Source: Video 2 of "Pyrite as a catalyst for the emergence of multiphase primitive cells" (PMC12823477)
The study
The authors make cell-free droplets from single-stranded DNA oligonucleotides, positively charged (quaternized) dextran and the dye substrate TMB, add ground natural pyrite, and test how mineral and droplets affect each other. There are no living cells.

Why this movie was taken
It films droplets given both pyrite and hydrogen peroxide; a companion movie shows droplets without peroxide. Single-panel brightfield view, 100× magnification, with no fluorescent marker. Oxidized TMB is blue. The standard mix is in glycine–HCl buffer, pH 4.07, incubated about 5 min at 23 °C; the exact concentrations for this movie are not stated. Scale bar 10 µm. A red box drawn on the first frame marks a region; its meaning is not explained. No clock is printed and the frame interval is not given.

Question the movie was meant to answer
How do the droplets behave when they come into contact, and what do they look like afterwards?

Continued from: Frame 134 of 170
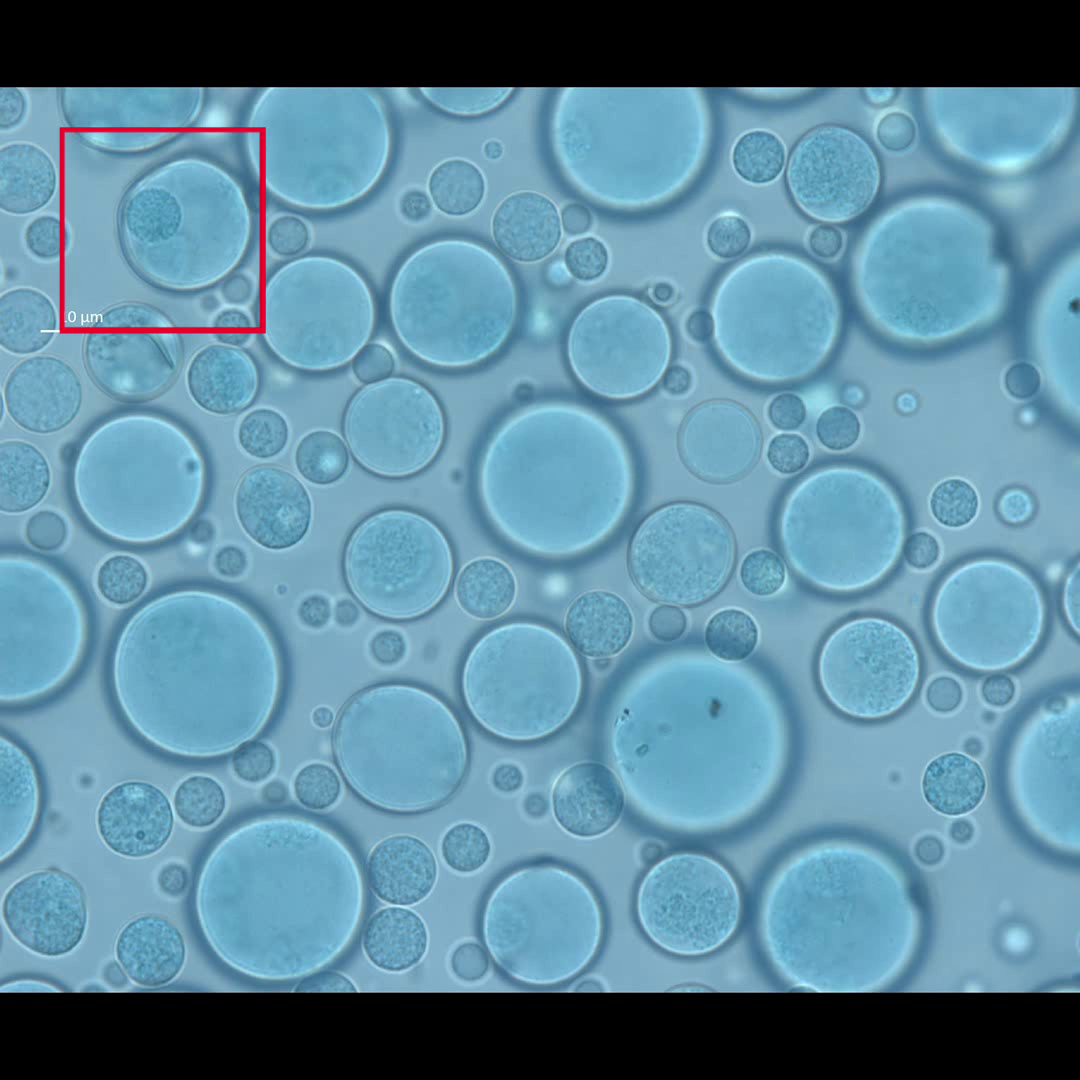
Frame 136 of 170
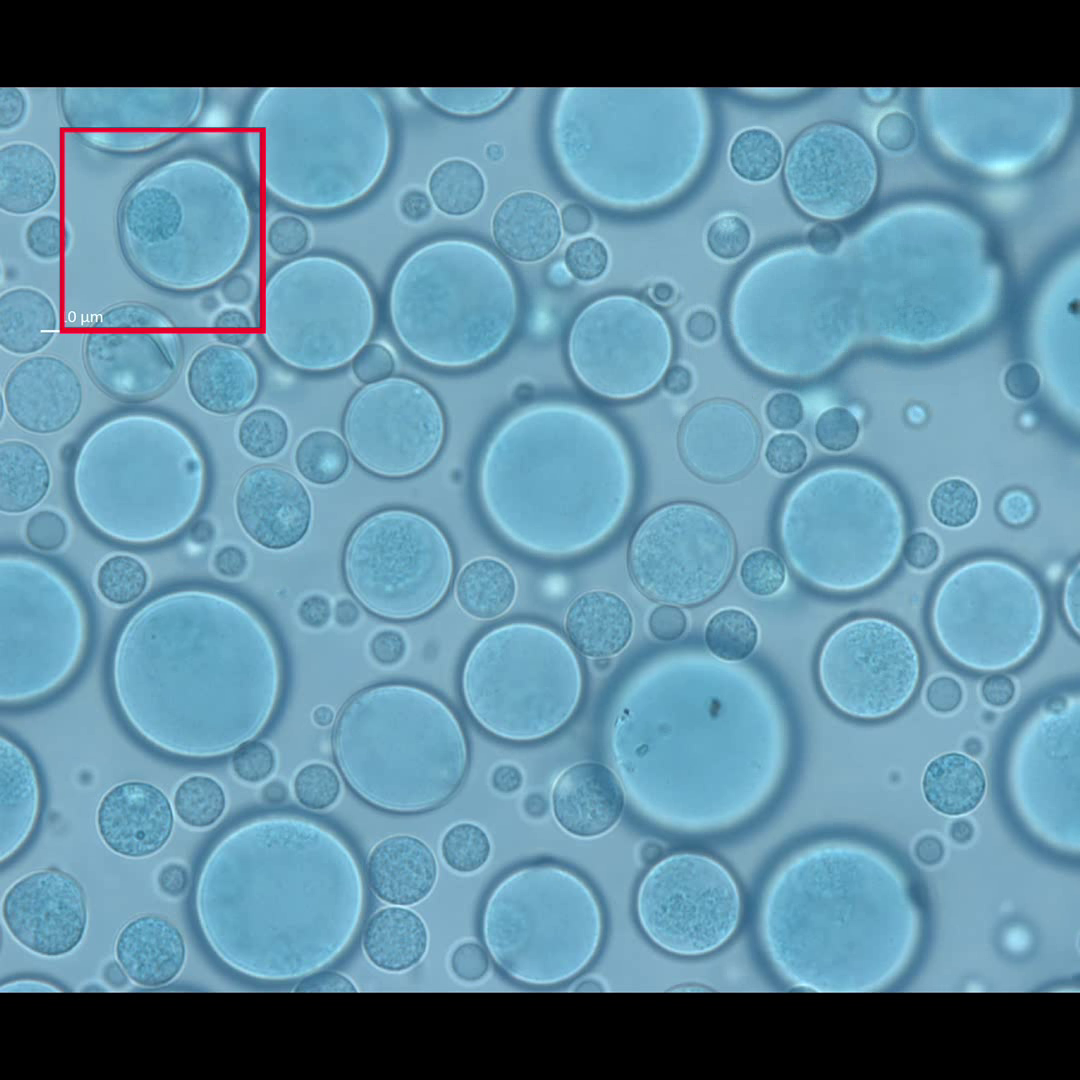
Two large, smooth droplets coalesce, so the standstill at frame 134 was a pause rather than a settled state. They are still separate at frame 135 and joined at 136, one refresh of the scene later, so the opening of the neck is too fast to resolve here. The partners, about 15 and 18 µm across, were separated by a dark gap and now share one peanut-shaped outline with a neck roughly 13 µm wide. No boundary crosses the neck, and the outer ends have drawn inward, the smaller partner's by about 2 µm. The film between them probably ruptured, after which the neck's tight curvature drew liquid in. This favours fusion over overlap in depth and suggests that these smooth droplets are fairly fluid.

Their contents have not had time to mix, as the granular patch stays in the larger lobe. The notch shifts inward with its rim, weakly supporting an attached body. The smaller lobe's retreat leaves a small neighbour behind, while another at the neck keeps its outline, probably at a different depth. The boxed disc is unchanged.

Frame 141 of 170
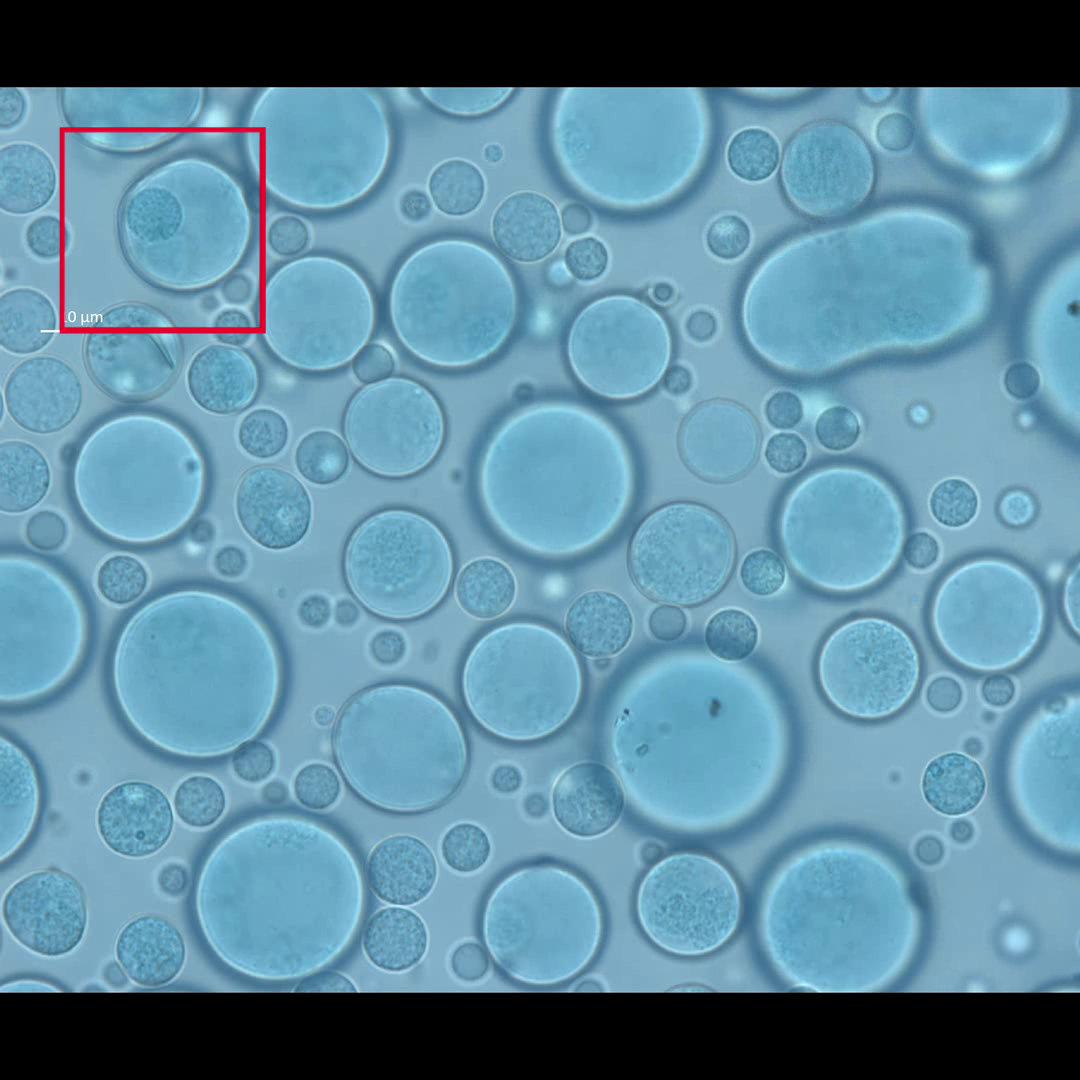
The merged pair keeps relaxing as one liquid body. Its neck widens from about 13 to 16 µm while its ends draw in, shortening it by roughly 3 µm, as surface tension trades surface area for a compact shape. The peanut becomes a bean: the neck has filled on the side facing the granular neighbour but stays concave on the other.

The roughly 4 µm droplet at the neck is lost from view as that side fills, and a faint grainy trace lies just inside the surface where it was. The advancing surface probably met and absorbed it, so the earlier suggestion that it lay at a different depth now looks weaker, although it could be hidden beneath the body. The granular neighbour shifts slightly away and keeps its outline despite near contact. Its texture looks fainter and streaky, but video compression smears grain in droplets that have just moved, so this is not evidence of shear inside it.

Granular material persists inside the merged body, so shape again changes faster than contents mix. The dark notch travels with its rim, further supporting an attached body. The boxed disc is unchanged.

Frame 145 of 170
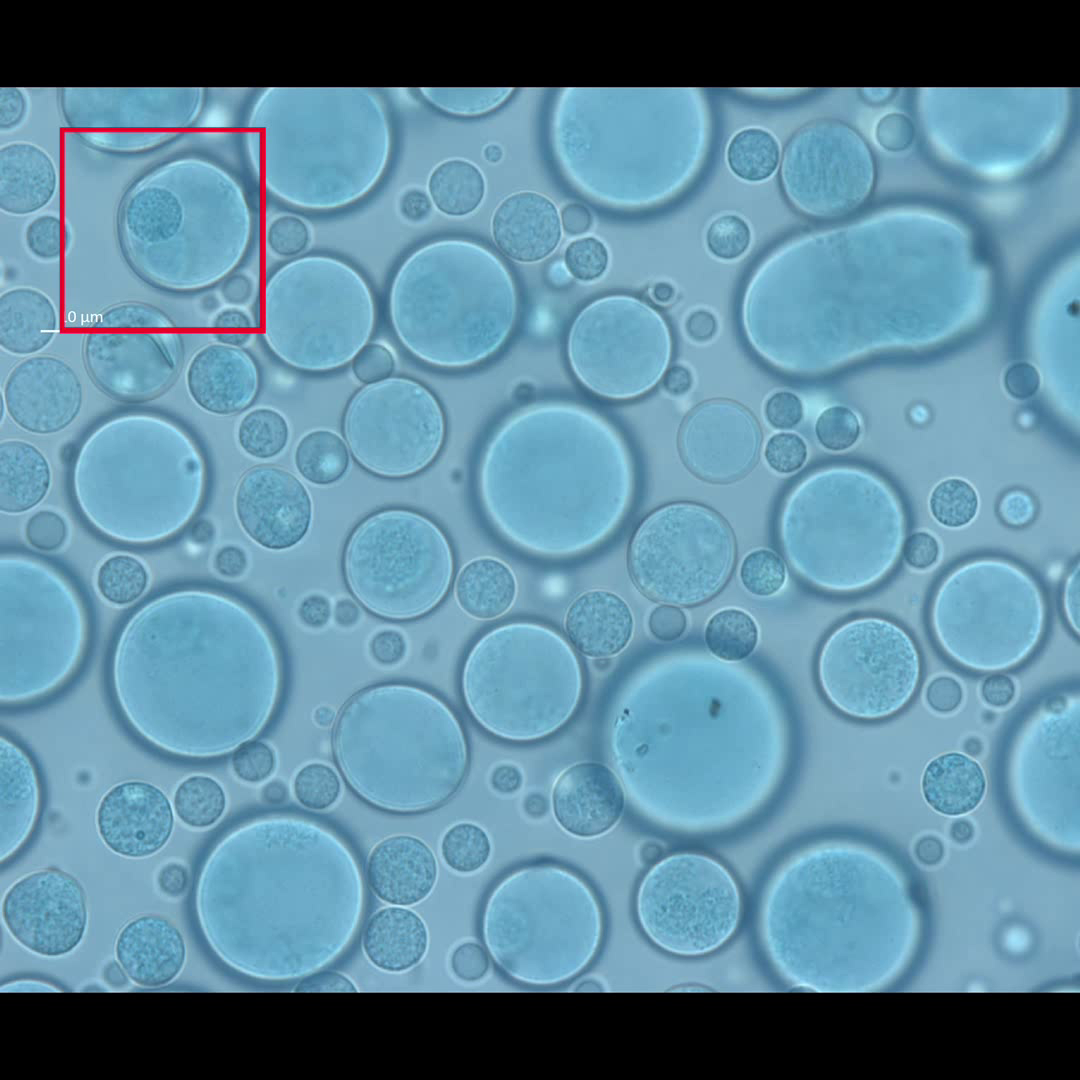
The droplets show nothing new here: this is the same view of the merged pair as at frame 141, held on screen. Its length and the shallow concavity on its free side are therefore unchanged, which does not mean that relaxation has slowed. The curved parts of the outline should still give surface tension something to pull on, but how the body answers cannot be read until the scene refreshes.

The granular neighbour is still unfused against the merged body, so near contact had not yet ruptured the film when this view was recorded. Its streaks and the unmixed boxed disc likewise carry no new information about how their contents behave.

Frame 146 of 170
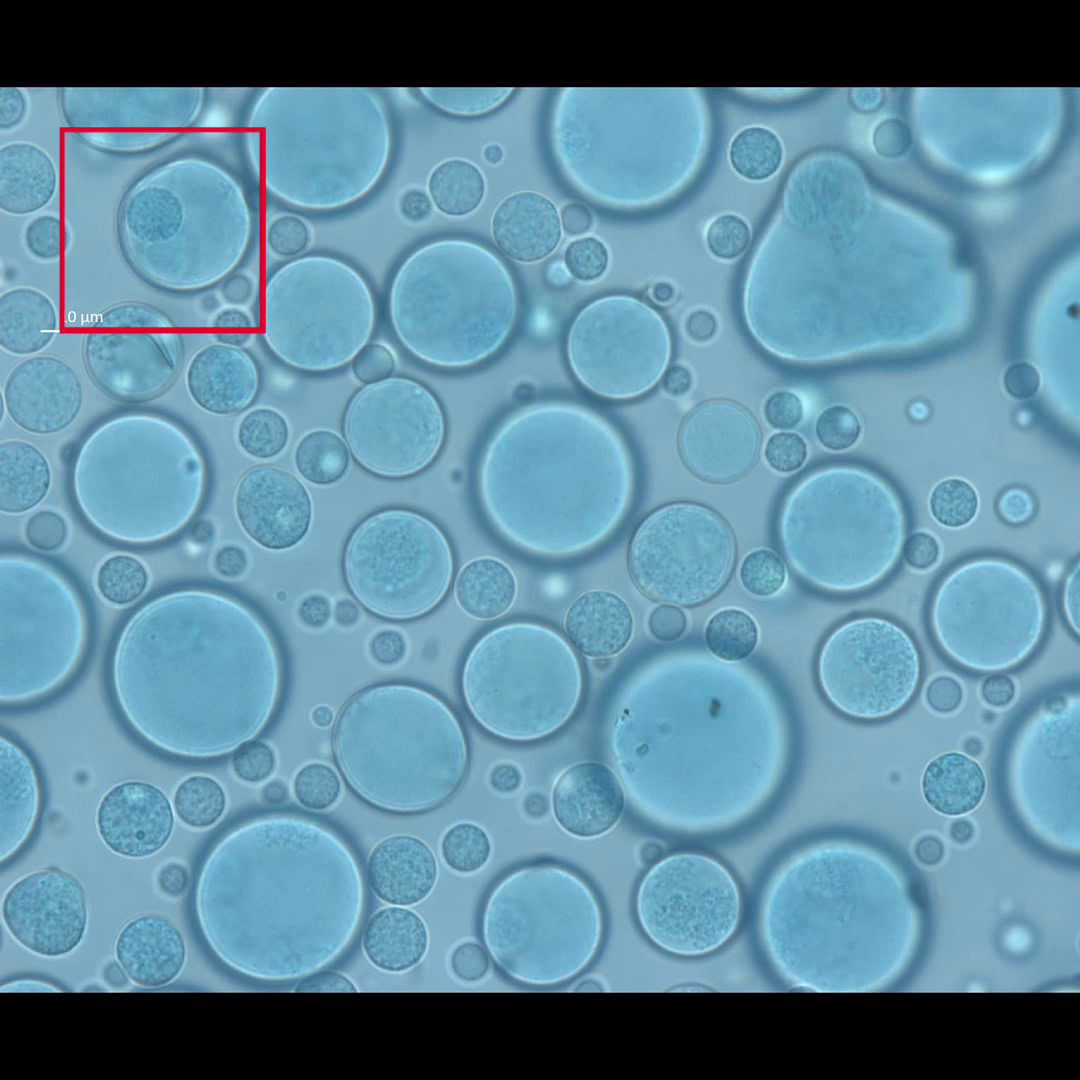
The granular neighbour, about 11 µm across, fuses with the merged body, so their near contact was a delay rather than a permanent barrier. At this refresh, the first since frame 141, the outlines have become continuous, and the neck is already about as wide as the granular droplet. The film between them probably drained slowly until it ruptured, after which surface tension widened the neck. Both happened within one refresh, so their speeds cannot be separated.

The new surface pulls on the whole body, which becomes roughly triangular: the granular droplet's outer side moves in by about 3 µm, the far lobe retracts by about 2 µm with its dark notch, and the remaining concavity flattens. A lobe that still moves this freely is not held by firm adhesion to the glass.

The granular material persists as a distinct core, slightly narrower than before, with a small separate grainy trail beside it, perhaps from the droplet lost at the neck. The smooth liquid has probably begun to flow around the core, as around the boxed disc, which is unchanged. Surfaces again join well before contents mix.

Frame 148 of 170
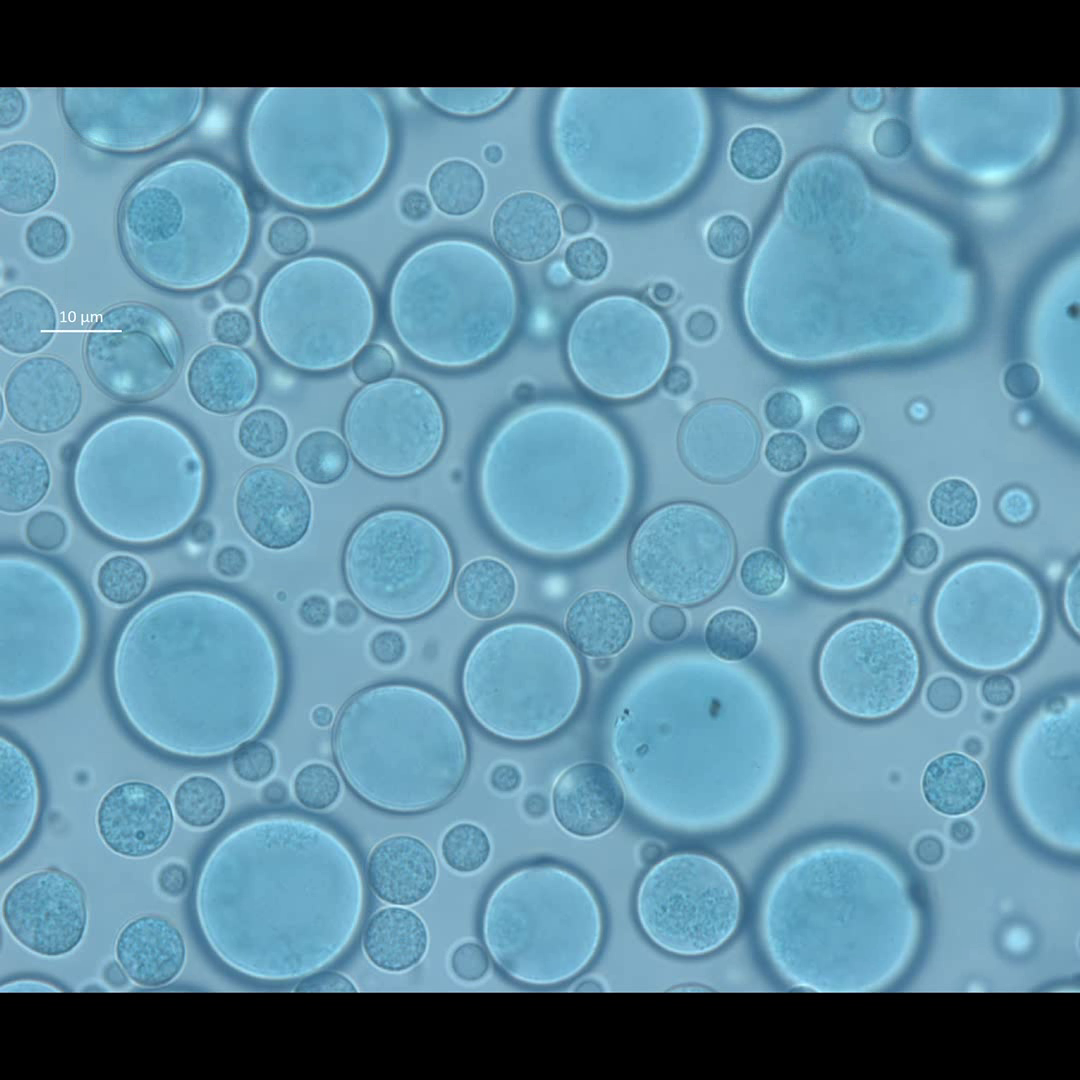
The droplets show no change because the scene has not been refreshed since frame 146; only the drawn box has gone. The fused body's triangular outline and granular core, the unmixed disc and even small free droplets therefore sit exactly where they were. This stillness says nothing about viscosity, a stiff core or a pinned edge.

The order of events stands: surfaces join, shape recovers partly, and contents remain separate. The blunt corners and the dip beside the core should still give surface tension something to pull on.

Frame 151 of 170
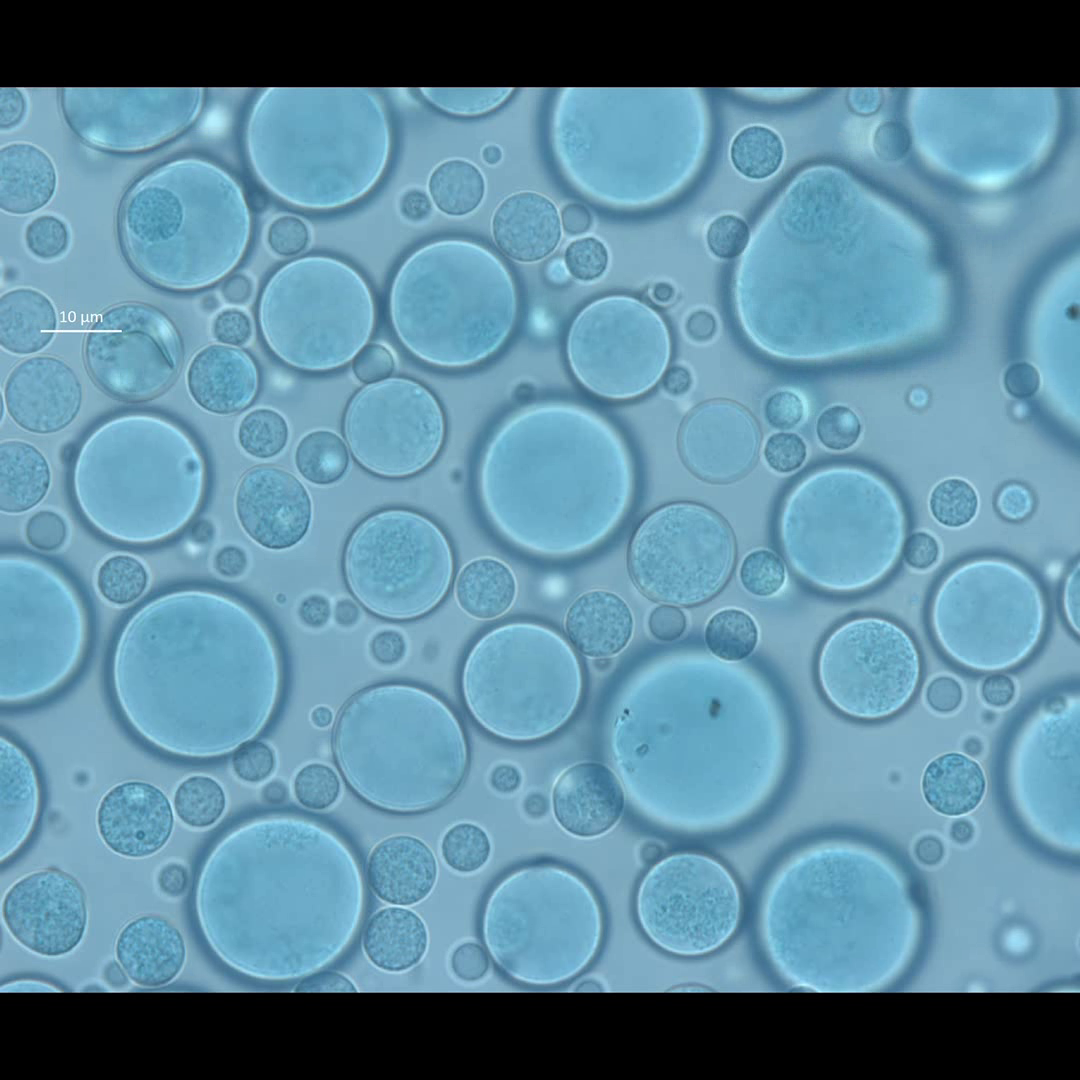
The fused body keeps relaxing, so neither a stiff core nor a pinned edge locks its shape. Surface tension fills the dips on either side of the granular core. The granular end sinks inward by about 2 µm and the far lobe retracts by about 3 µm, while the opposite flank bulges out by about 1 µm as displaced liquid moves into it. The notch again travels with its rim. All this appears at a single refresh of the scene, one step after the fusion itself, so the body is still recovering its shape quickly compared with the mixing of its contents.

The core looks coarsely grainy again, as the granular droplet did before it moved, with a ragged inner edge and a thin clear margin outside. Smooth liquid has probably flowed around it. This softer boundary contrasts with the unchanged, sharp-edged boxed disc and suggests that granular contents differ in how readily they disperse.

The bulging flank now meets or overlaps a small droplet, which keeps its outline, so this contact has not yet led to fusion.

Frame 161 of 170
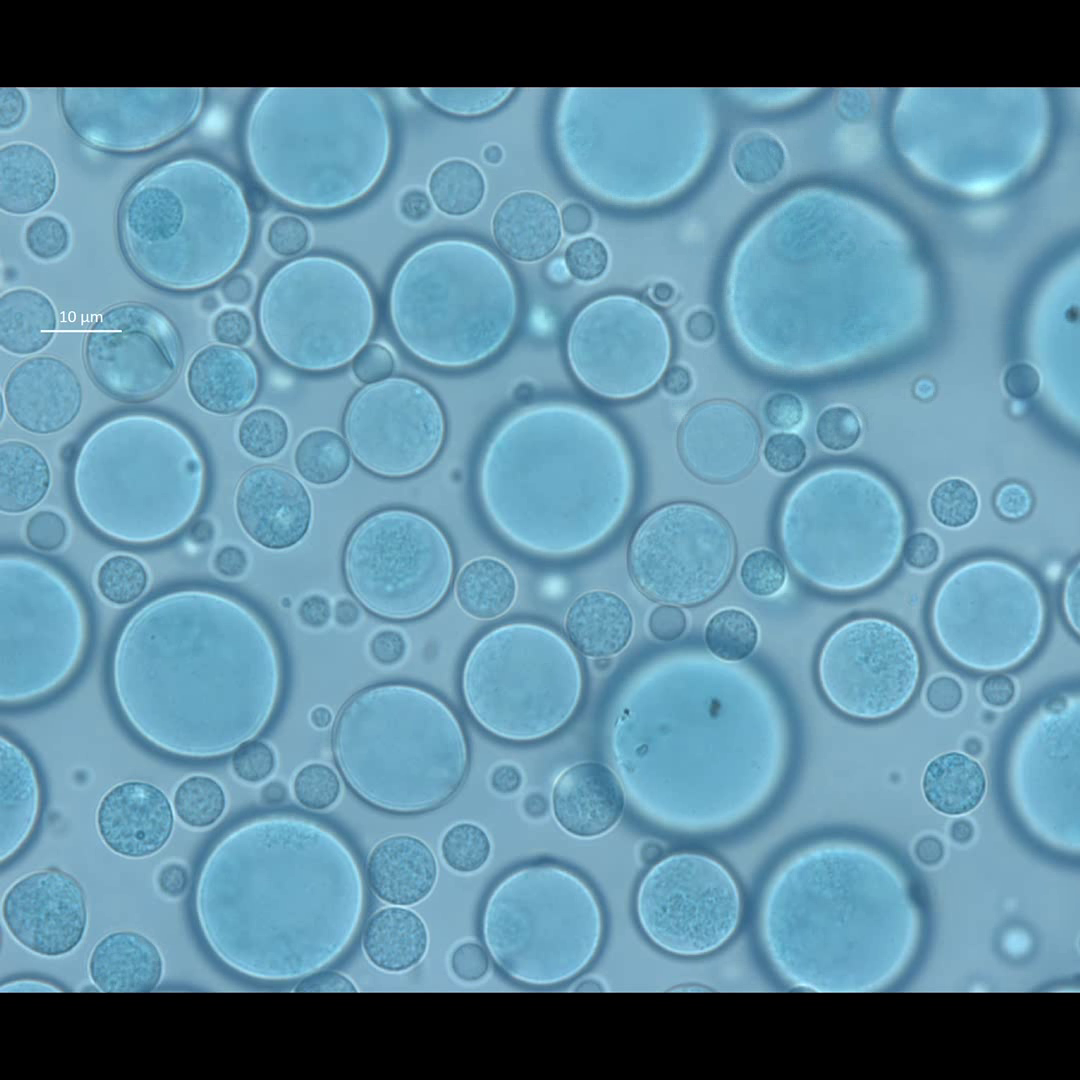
The fused body keeps rounding and apparently takes in another droplet. The small droplet against its flank, about 5 µm across, keeps its outline through frame 160 but is gone by 161, when the flank has pushed out by about 1.5 µm and is smooth. Probably the film between them ruptured, though the flank may have slid over it. Surface tension also draws in the granular end and the notched lobe by about 2.5 µm each, while the opposite side bulges. The notch persists, so that lobe is still not round. The core looks fainter and streaky, but moving grain is smeared by video compression, so dispersal cannot be inferred.

Three other small partners disappear, probably by fusion. One vanishes at the field edge as a large droplet shifts toward it. Another vanishes at frame 156 as its granular neighbour jumps about 3 µm. Elsewhere, the bright, out-of-focus spot lying over a granular droplet dissolves into its texture at frame 161, and that droplet, constant at 6.6 µm until then, starts to widen, as if the spot were a free droplet that it has absorbed. Overlap in depth remains possible for the first two. The boxed disc is unchanged.

